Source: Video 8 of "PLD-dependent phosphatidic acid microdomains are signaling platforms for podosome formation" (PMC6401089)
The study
The authors ask what the two phospholipase D enzymes, PLD1 and PLD2, and their lipid product phosphatidic acid (PA) do in podosomes, the small actin-based adhesion structures of human dendritic cells. They use drugs selective for each enzyme, a fluorescent PA sensor and live imaging.

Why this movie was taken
It is one of a pair in which resting cells, adherent and not otherwise stimulated, are filmed before and after one of the two inhibitors; here it is the PLD1 inhibitor, 5 µM. The cell is a primary human monocyte-derived dendritic cell transfected with GFP-PASS (PA sensor) and LifeAct-iRFP (F-actin; podosome cores are actin-rich), filmed by TIRF, which shows only the part of the cell close to the glass. Left: GFP-PASS, grey. Middle: actin, grey. Right: merge, GFP-PASS green, actin magenta. The label reads NT (not treated) at the start and 'PLD1inh. 5uM' later. The printed clock runs from 0 to 23 min. The caption gives 2 frames per second, but the file has only 175 frames, about 8 s apart if evenly spaced. No scale bar is seen in the frames shown.

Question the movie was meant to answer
Does inhibiting PLD1 change the podosomes or the PA sensor signal in a resting dendritic cell, and if so, when and where?

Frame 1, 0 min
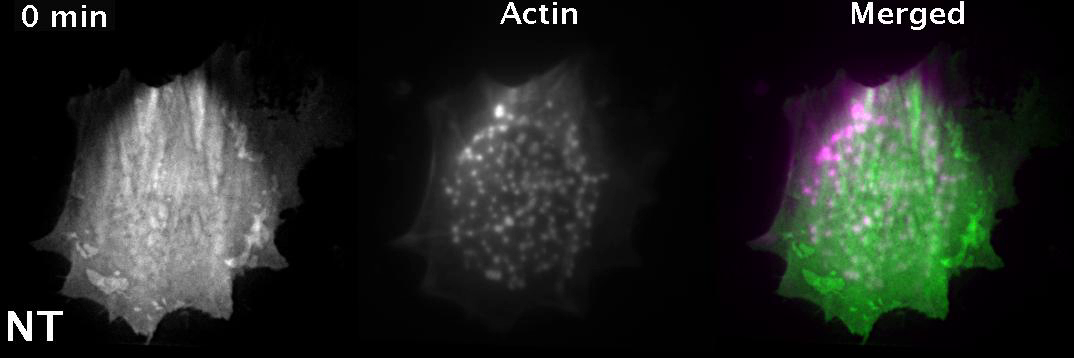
This dendritic cell is resting and well attached, with well over a hundred podosomes holding its ventral membrane to the glass. LifeAct marks their actin cores as discrete dots, clustered under the cell body and absent from most of the thin, pointed margin. From other work, each core is a column of branched actin built by WASP and Arp2/3 (PMC4294773), ringed by integrins and adaptors such as vinculin and linked to its neighbours by contractile actomyosin cables. Podosomes in dendritic cells last from about 30 s to 5 min (PMC1885947), so a stable cluster depends on continuous actin polymerisation.

PLD1 and PLD2 cut phosphatidylcholine into choline and PA, a lipid that can recruit or activate actin regulators, including the kinases that make PI(4,5)P2. The PLD1 inhibitor will test whether PLD1's share of that PA is needed here.

Before the drug, GFP-PASS covers most of the ventral membrane, with long streaks and bright patches near the margin, probably membrane folds or PA-rich areas. On top of this uneven coat the sensor is modestly concentrated at the podosomes: about nine in ten cores sit on sensor signal brighter than the membrane just around them, typically by 7%. PA is therefore probably enriched at cores, although the sensor's lipid-binding motif also responds to other anionic lipids (PMC4245137) and close membrane contact could add to the signal. The sensor fades along one flank where cores are brightest; membrane height and uneven TIRF illumination also affect its brightness, so that need not mean less PA.

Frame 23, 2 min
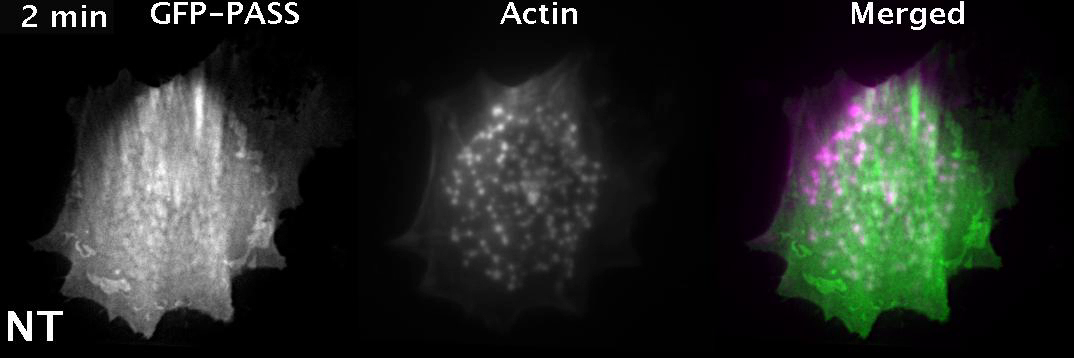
The untreated cell keeps its podosome cluster by replacing and remodelling individual cores. Over these two minutes the cluster holds its outline and nearly its number of cores, and the pointed margin barely moves, while single cores change. The brightest core, at the cluster's edge, dims gradually, while cores along the sensor-poor flank become more distinct. Near the cluster's centre an irregular actin patch starts to form at about 1 min and keeps strengthening to the end of the interval. It is probably several cores growing close together, where local actin polymerisation outpaces disassembly.

GFP-PASS also rises at that patch, from about 3% to 7–8% above the surrounding membrane, and does so as the actin builds. That fits local PA enrichment where actin is assembling, but membrane settling closer to the glass would raise both signals in TIRF. Elsewhere one sensor streak near the margin fades while its neighbour stays bright, and the peripheral patches change shape, so the sensor-bearing membrane is itself mobile. This turnover is the baseline against which any loss of cores has to be judged.

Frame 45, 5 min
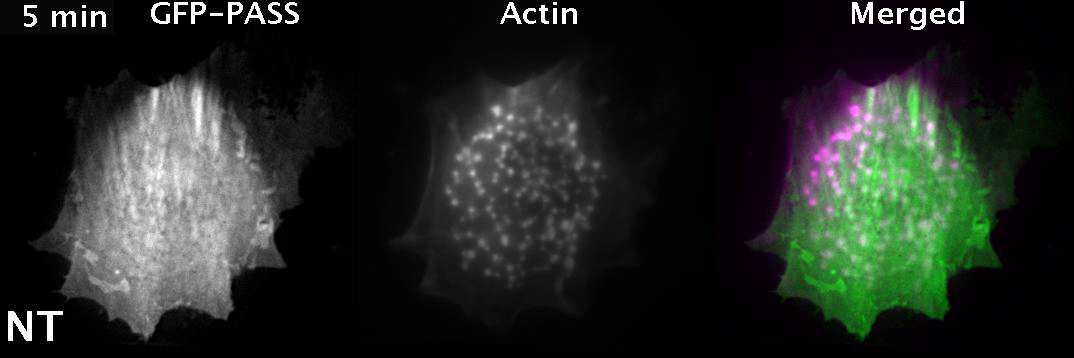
The cell, still untreated, keeps remodelling its podosomes within a stable cluster. The irregular central actin patch peaks at about 3 min, weakens after that and by 5 min has given way to separate, dimmer cores. Disassembly there has probably overtaken Arp2/3-driven polymerisation, leaving smaller podosomes, so the patch was a passing surge of actin. Meanwhile a few cores at the cluster edge near the sensor streaks brighten, while the sensor-poor flank loses a few of its cores between 4 and 5 min. The cluster outline and pointed margin hold.

GFP-PASS falls where the patch disperses, from about 7% above the surrounding membrane to about 5% below it, in step with the actin. The sensor therefore rose and fell with the surge, which supports a link between PA and local actin assembly, although a change in membrane height would move both signals too. Elsewhere the sensor streaks change in width and length, and a patch at the margin shrinks into a small loop, probably as membrane folds rearrange, while the sensor stays broadly spread over the ventral membrane. The baseline therefore includes both the loss of local actin accumulations and the strengthening of cores elsewhere, without PLD1 inhibition.

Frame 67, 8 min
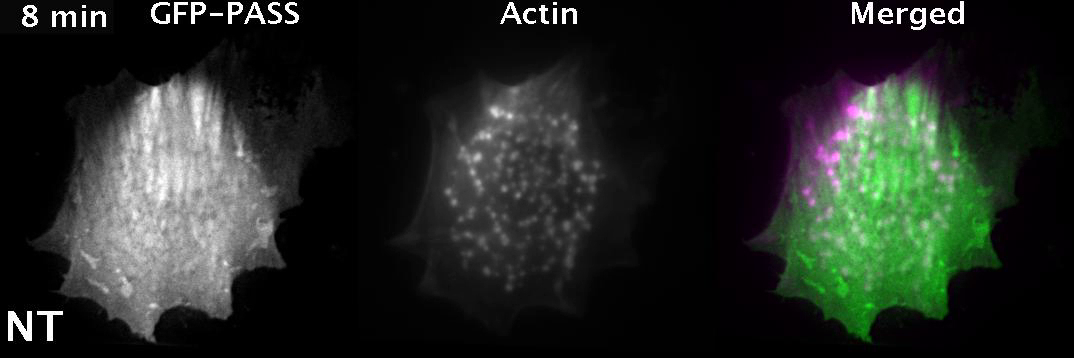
The cell, still untreated, keeps its podosome cluster in place while actin shifts among the cores. Along the sensor-poor flank single cores trade brightness, but the row keeps its number of cores and its overall actin, so assembly and disassembly are balanced there. At the cluster edge near the concave margin, one core brightens up to about 7 min and then stays bright as an elongated patch at 8 min, probably neighbouring cores partly merging as actin turns over. The interior stays populated with cores and the pointed margin holds.

GFP-PASS gains a set of parallel streaks over the cell centre from about 6 min, and they persist. No matching actin build-up appears there, so this is not a podosome-linked PA burst. Membrane lying closer to the glass, perhaps in ridges, could explain it, as could TIRF streaking along the beam, since all the streaks run the same way. The elongated sensor patches near the opposite margin break into smaller pieces. The whole ventral sensor signal has also risen by about 7% since the start without any drug, so small slow changes in its level belong to the baseline.

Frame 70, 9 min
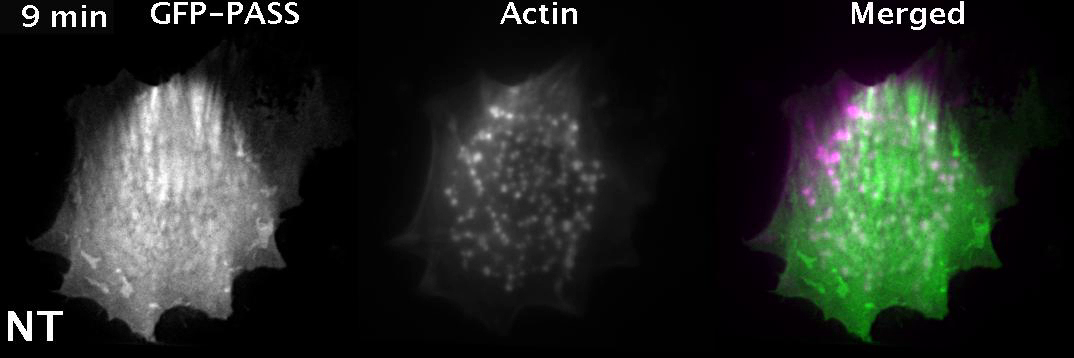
The untreated cell holds its podosome cluster essentially unchanged over this short interval, roughly 24 s if the frames are evenly spaced. Individual cores can be followed from start to finish, including those along the sensor-poor flank and in the brighter group near the concave margin, with no clear assembly or loss. Because podosome actin turns over faster than whole cores come and go, each core is probably still exchanging actin while polymerisation and disassembly stay nearly balanced.

GFP-PASS also stays broadly spread. Its parallel central streaks and its patches near the margin opposite the concave edge keep their positions and shapes, as expected of fixed membrane topography or TIRF streaking rather than a brief PA pulse. About nine in ten cores still carry a small local excess of sensor. This is the last view before the inhibitor and a steady baseline.

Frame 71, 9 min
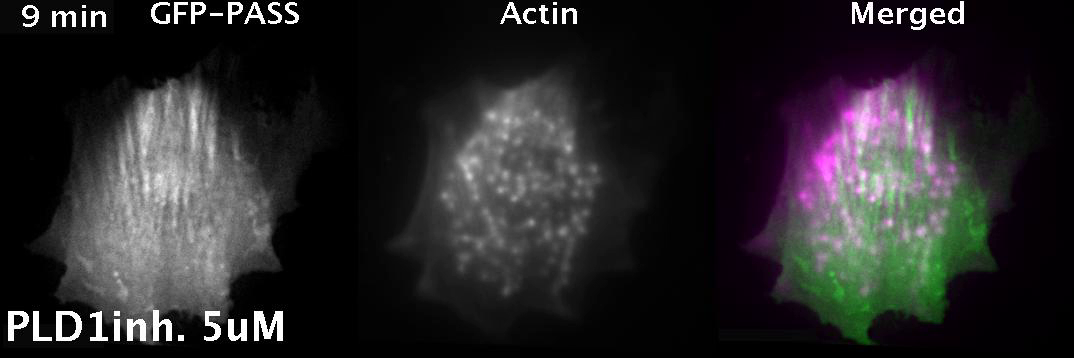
The recording is now labelled with the PLD1 inhibitor, and the cell's podosome cluster is still in place. Once a small shift of the whole cell is allowed for, most cores keep their arrangement in the interior and along the sensor-poor flank, so there is no immediate collapse. The cores look softer, with more diffuse LifeAct signal around them, and the bright group near the concave margin stands out less.

GFP-PASS drops by about 20% over the whole ventral membrane in this single step, and its patches near the opposite margin lose their outlines, while the central streaks remain and shift in pattern. LifeAct rises by over a third in the same step, even on the empty glass, and loses nearly half its sharpness. A drop in PLD1-derived PA would not do that. The two parts were probably recorded or displayed with different settings, with a focus change as the drug was added, so sensor and actin levels cannot be compared directly across this join. The inhibitor must still enter the cell and existing PA must be cleared, so any PLD1 effect should be judged on changes that last or grow from here.

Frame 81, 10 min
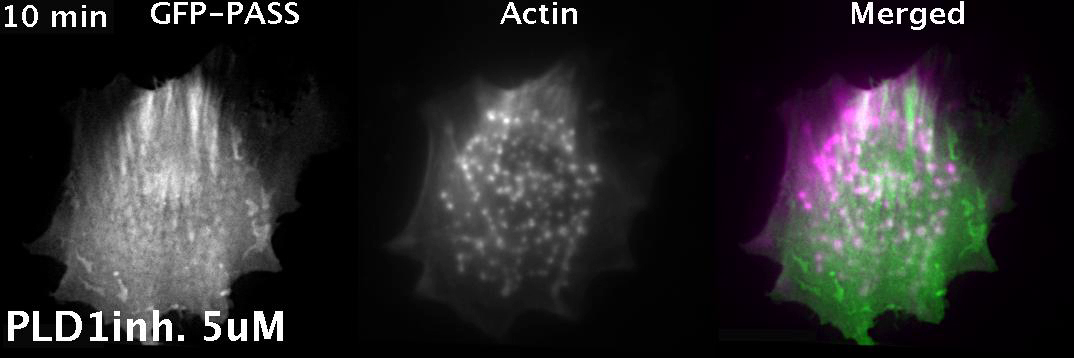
In the first minute or so of PLD1 inhibition, the cell keeps its podosome cluster. LifeAct cores sharpen progressively back into discrete dots in nearly the same arrangement, including those along the sensor-poor flank and the bright group near the concave margin. Actin polymerisation is therefore still sustaining the cores, and the pointed margin holds.

GFP-PASS stays broadly spread, and its curled structures near the margins regain their outlines as the cores sharpen, which supports a temporary focus shift when the drug was added. Its level recovers only about a third of the earlier drop, while the LifeAct level stays raised, so a lasting difference in recording or display probably remains and the lower sensor level should not be read as PA loss. The streaks nearest the concave margin persist, while those over the cell centre merge into a finer texture that stands out a little more from the membrane around it.

Relative to the membrane around them, the cores still carry sensor as before, about 8% above it. So far neither podosomes nor sensor shows a clear PLD1-dependent change. PLD2 or other PA sources may be enough, or the inhibitor may need longer to act.

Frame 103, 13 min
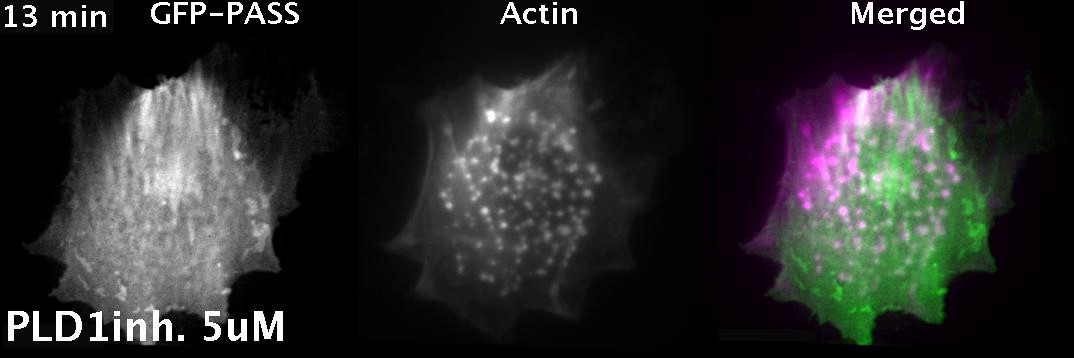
About 3 to 4 min into PLD1 inhibition, the cell still maintains its full podosome cluster, with about 110 cores detectable, as many as just before the drug. Cores soften slightly around 11 min and sharpen again across the whole cluster by 12 to 13 min, which is probably focus. Within the group near the concave margin a few cores brighten somewhat more than the rest and form a tight clump, so local polymerisation probably outpaces disassembly there. The untreated cell showed similar surges, so this does not point to PLD1.

GFP-PASS stays broadly spread and brightens slightly overall as the cores sharpen. The streaks near the concave margin lose contrast, while the sensor signal over the cell centre becomes more compact and stands out more, by nearly 30% over the neighbouring membrane. A curled structure at the side margin shrinks to a bright spot, probably a membrane fold collapsing. These opposing local changes fit shifting membrane topography or illumination better than falling PA, and the cores keep their small local excess of sensor.

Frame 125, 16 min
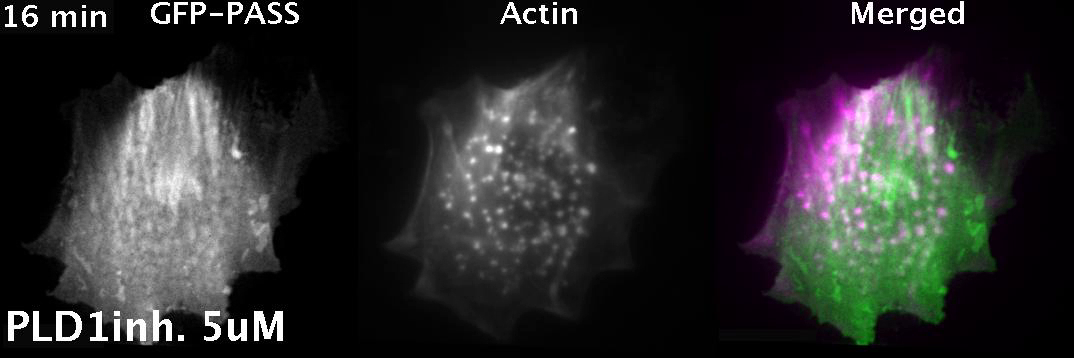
About 6 to 7 min into PLD1 inhibition, the cell still sustains its podosome cluster while actin moves between cores. The tight clump near the concave margin weakens from about 14 min, leaving mainly one bright core there by 16 min, as a pair of cores deeper in the cluster brightens from 15 min. Actin assembly is therefore still able to strengthen individual cores. Several cores on the sensor-poor flank and toward the margin opposite the concave edge dim, and the cluster has slightly fewer detectable cores, roughly 103 against 110. That could be an early PLD1 effect, but the untreated cell lost about as many in its first 9 min, so normal turnover would explain it too.

GFP-PASS stays broadly spread, and its central bright area persists. Near the concave margin the streaks re-sort, one becoming narrow and distinct around 14 to 15 min, without matching podosome changes. Smaller patches at the far margins fade, probably as folds flatten. Neither signal shows a clear cell-wide response, although PASS cannot separate PLD1-derived PA from PA made by other routes.

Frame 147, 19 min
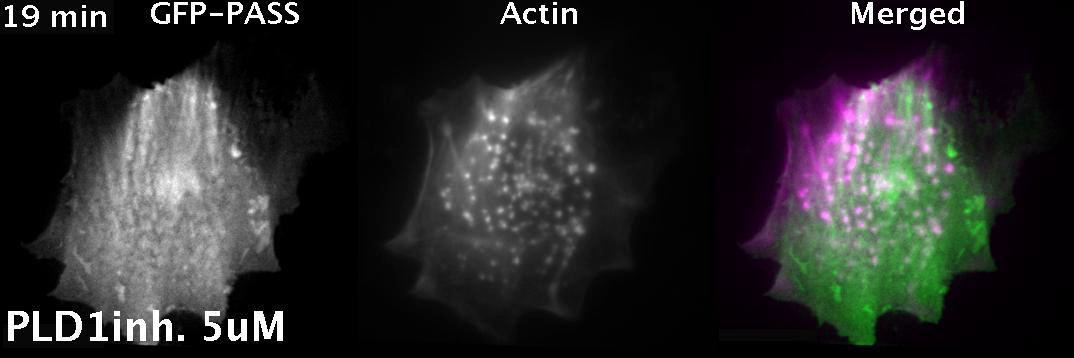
Seven to ten minutes into PLD1 inhibition, the cell begins to lose podosomes at one side of its cluster while sustaining the rest. Cores toward the margin opposite the concave edge keep fading and a few disappear, leaving about 11 of the 15 that stood in the outer zone at 13 min, and the sensor-poor flank loses a few more, whereas the centre stays densely populated. Actin also moves near the concave margin: the core left there brightens again up to about 18 min, and the bright pair deeper in dims after 17 min, as disassembly there probably overtakes polymerisation. The thinning has now continued across two intervals, and its regional pattern makes uniform LifeAct bleaching a poor sole explanation. It could be a slow PLD1 effect, but a resting cell may also shift its cluster spontaneously.

GFP-PASS still covers the thinning zone, so the membrane there has probably not lifted far from the glass, and the cores that remain there still carry their local excess of sensor. Near the concave margin one streak weakens while others toward the sensor-poor flank become narrow and distinct; the central bright area persists, a little less marked. The sensor therefore shows local redistribution rather than a cell-wide fall.

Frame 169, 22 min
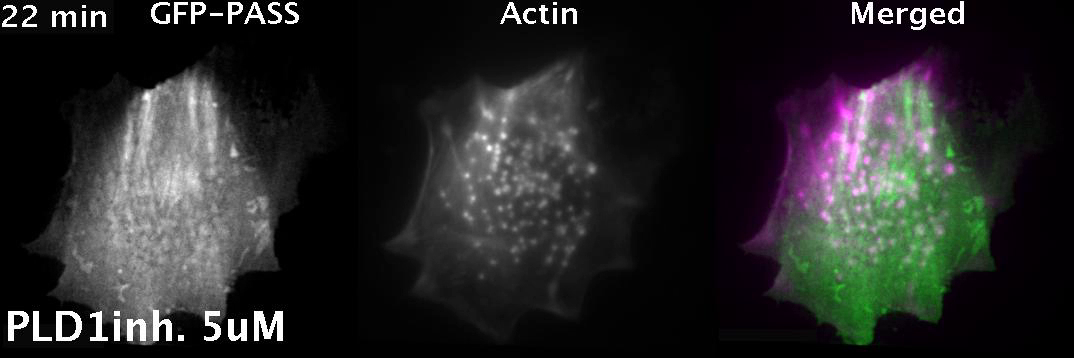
Ten to thirteen minutes into PLD1 inhibition, the cell empties much of the outer part of its podosome cluster while still concentrating actin elsewhere. In the zone toward the opposite margin, core after core fades without replacement, leaving about 7 of the 11 present at 19 min, mostly isolated ones, and the cluster draws in toward its centre. There the cores remain dense. Cores deeper in from the concave margin, beside the sensor-poor flank, brighten from about 20 min and form a short, tight row, while the group nearest that margin weakens. Polymerisation can therefore still build strong actin foci without full PLD1 activity, so the deficit is one of place rather than a general failure of core assembly. Reduced PLD1-derived PA is one possible reason, and spontaneous retraction of the cluster is another.

GFP-PASS dims by 4 to 5% over the whole ventral membrane, mostly between 21 and 22 min, with a change in sharpness that suggests focus. The central bright area becomes a little less distinct from the membrane below it, continuing a slow decline, but keeps its contrast to the membrane on either side. The streaks near the concave margin sharpen. A selective PA fall at the centre is therefore not supported, and the emptying zone keeps its sensor coat.

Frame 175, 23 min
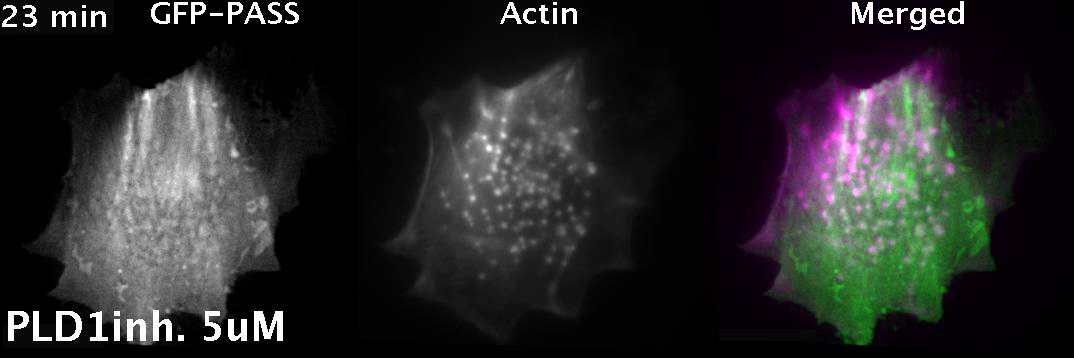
About 13 to 14 min into PLD1 inhibition, the cell ends the movie with its podosome cluster still assembled but smaller. Over this last minute or less, individual cores keep their places, including those in the centre and on the sensor-poor flank. The short, tight row deeper in from the concave margin keeps its actin. The zone toward the opposite margin stays sparse, without further clear loss.

GFP-PASS still covers the ventral membrane, its central brightness and streaks hold, and the remaining cores still stand about 8% above their local sensor background, as they did before the drug.

In this resting cell, then, PLD1 inhibition causes no abrupt loss of podosomes, and no loss of the sensor enrichment at cores. The main candidate effect is the slow emptying of one outer zone, which spontaneous turnover could also explain. PLD2 or other PA sources probably suffice for the cores that persist, though the movie does not itself show how fully PLD1 was blocked.

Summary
This resting dendritic cell attaches through over a hundred podosomes whose actin cores, in other work, depend on WASP- and Arp2/3-driven polymerisation balanced by disassembly. PLD-made PA may support that balance through actin regulators. From 0 to 9 min, untreated, the cell kept a broad cluster while single cores brightened and dimmed, and detectable cores drifted from about 119 to 111. A central actin patch grew to 3 min and dispersed by 5 min, and GFP-PASS rose and fell with it. Throughout, cores carried about 7–8% more sensor than the membrane just around them. The inhibitor label appears at about 9 min with a jump in both signal levels, in opposite directions, and a blur of the actin that cleared by about 12 min; this is optical or a change of settings. Cores could still strengthen afterwards: a clump near the concave margin at 12 to 13 min, a deeper pair at 16 min and a short row from 20 min. From about 14 min the zone toward the opposite margin lost cores, slowly at first and mostly after 19 min, and the sensor-poor flank lost a few, leaving about 92 cores at 23 min, dense centrally.

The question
The movie answers this partly. PLD1 inhibition causes no abrupt change: about 110 cores are present at 13 min, as before the drug. A slow, regional loss follows: the outer zone opposite the concave edge goes from about 15 cores at 13 min to 7 at 22 min, while the centre keeps about 40. A companion movie of another dendritic cell given the same inhibitor shows the same pattern more strongly, with outer cores lost and the inner ones largely kept, whereas an untreated companion cell kept its number and spread of cores. That makes a drug effect more likely, but without a vehicle control, and with a cell that was already losing a few cores, it is not proven. In a third companion cell the PLD2 inhibitor left only a handful of cores, a much larger loss. The sensor's enrichment at cores does not fall after PLD1 inhibition. Its absolute level cannot be compared across the drug addition, and its slow 10% fall from 13 to 23 min matches that of actin, as bleaching would produce. PASS also cannot separate PLD1-derived PA from other PA, and its binding motif responds to other anionic lipids (PMC4245137).

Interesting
First, podosome loss is regional: the cluster empties from one outer side while the centre persists. Outer cores may have weaker mechanical links to neighbours or less PA supply. I am fairly sure of the pattern, unsure of the cause. Tracking core lifetimes by region in drug- and vehicle-treated cells would test it.

Second, the sensor marks podosome cores, and still does with PLD1 inhibited. In a companion cell a PIP3 sensor, GFP-Akt-PH, is not raised at cores, so membrane lying closer to the glass is unlikely to be the whole explanation. PLD2 or another route may supply this PA; in macrophages PA persisted on phagosomes even with all PLD activity removed (PMC3557251). Confidence is moderate; a membrane marker beside PASS, and a PA-binding-deficient version, would test it.

Third, linear actin along the concave margins and near the concave edge looks clearer at 23 min than at 0 min. Actin may shift from podosomes into contractile bundles, perhaps through RhoA. Confidence is low, because the actin display became over a third brighter when the drug was added. Myosin II imaging and ROCK inhibition would test it.

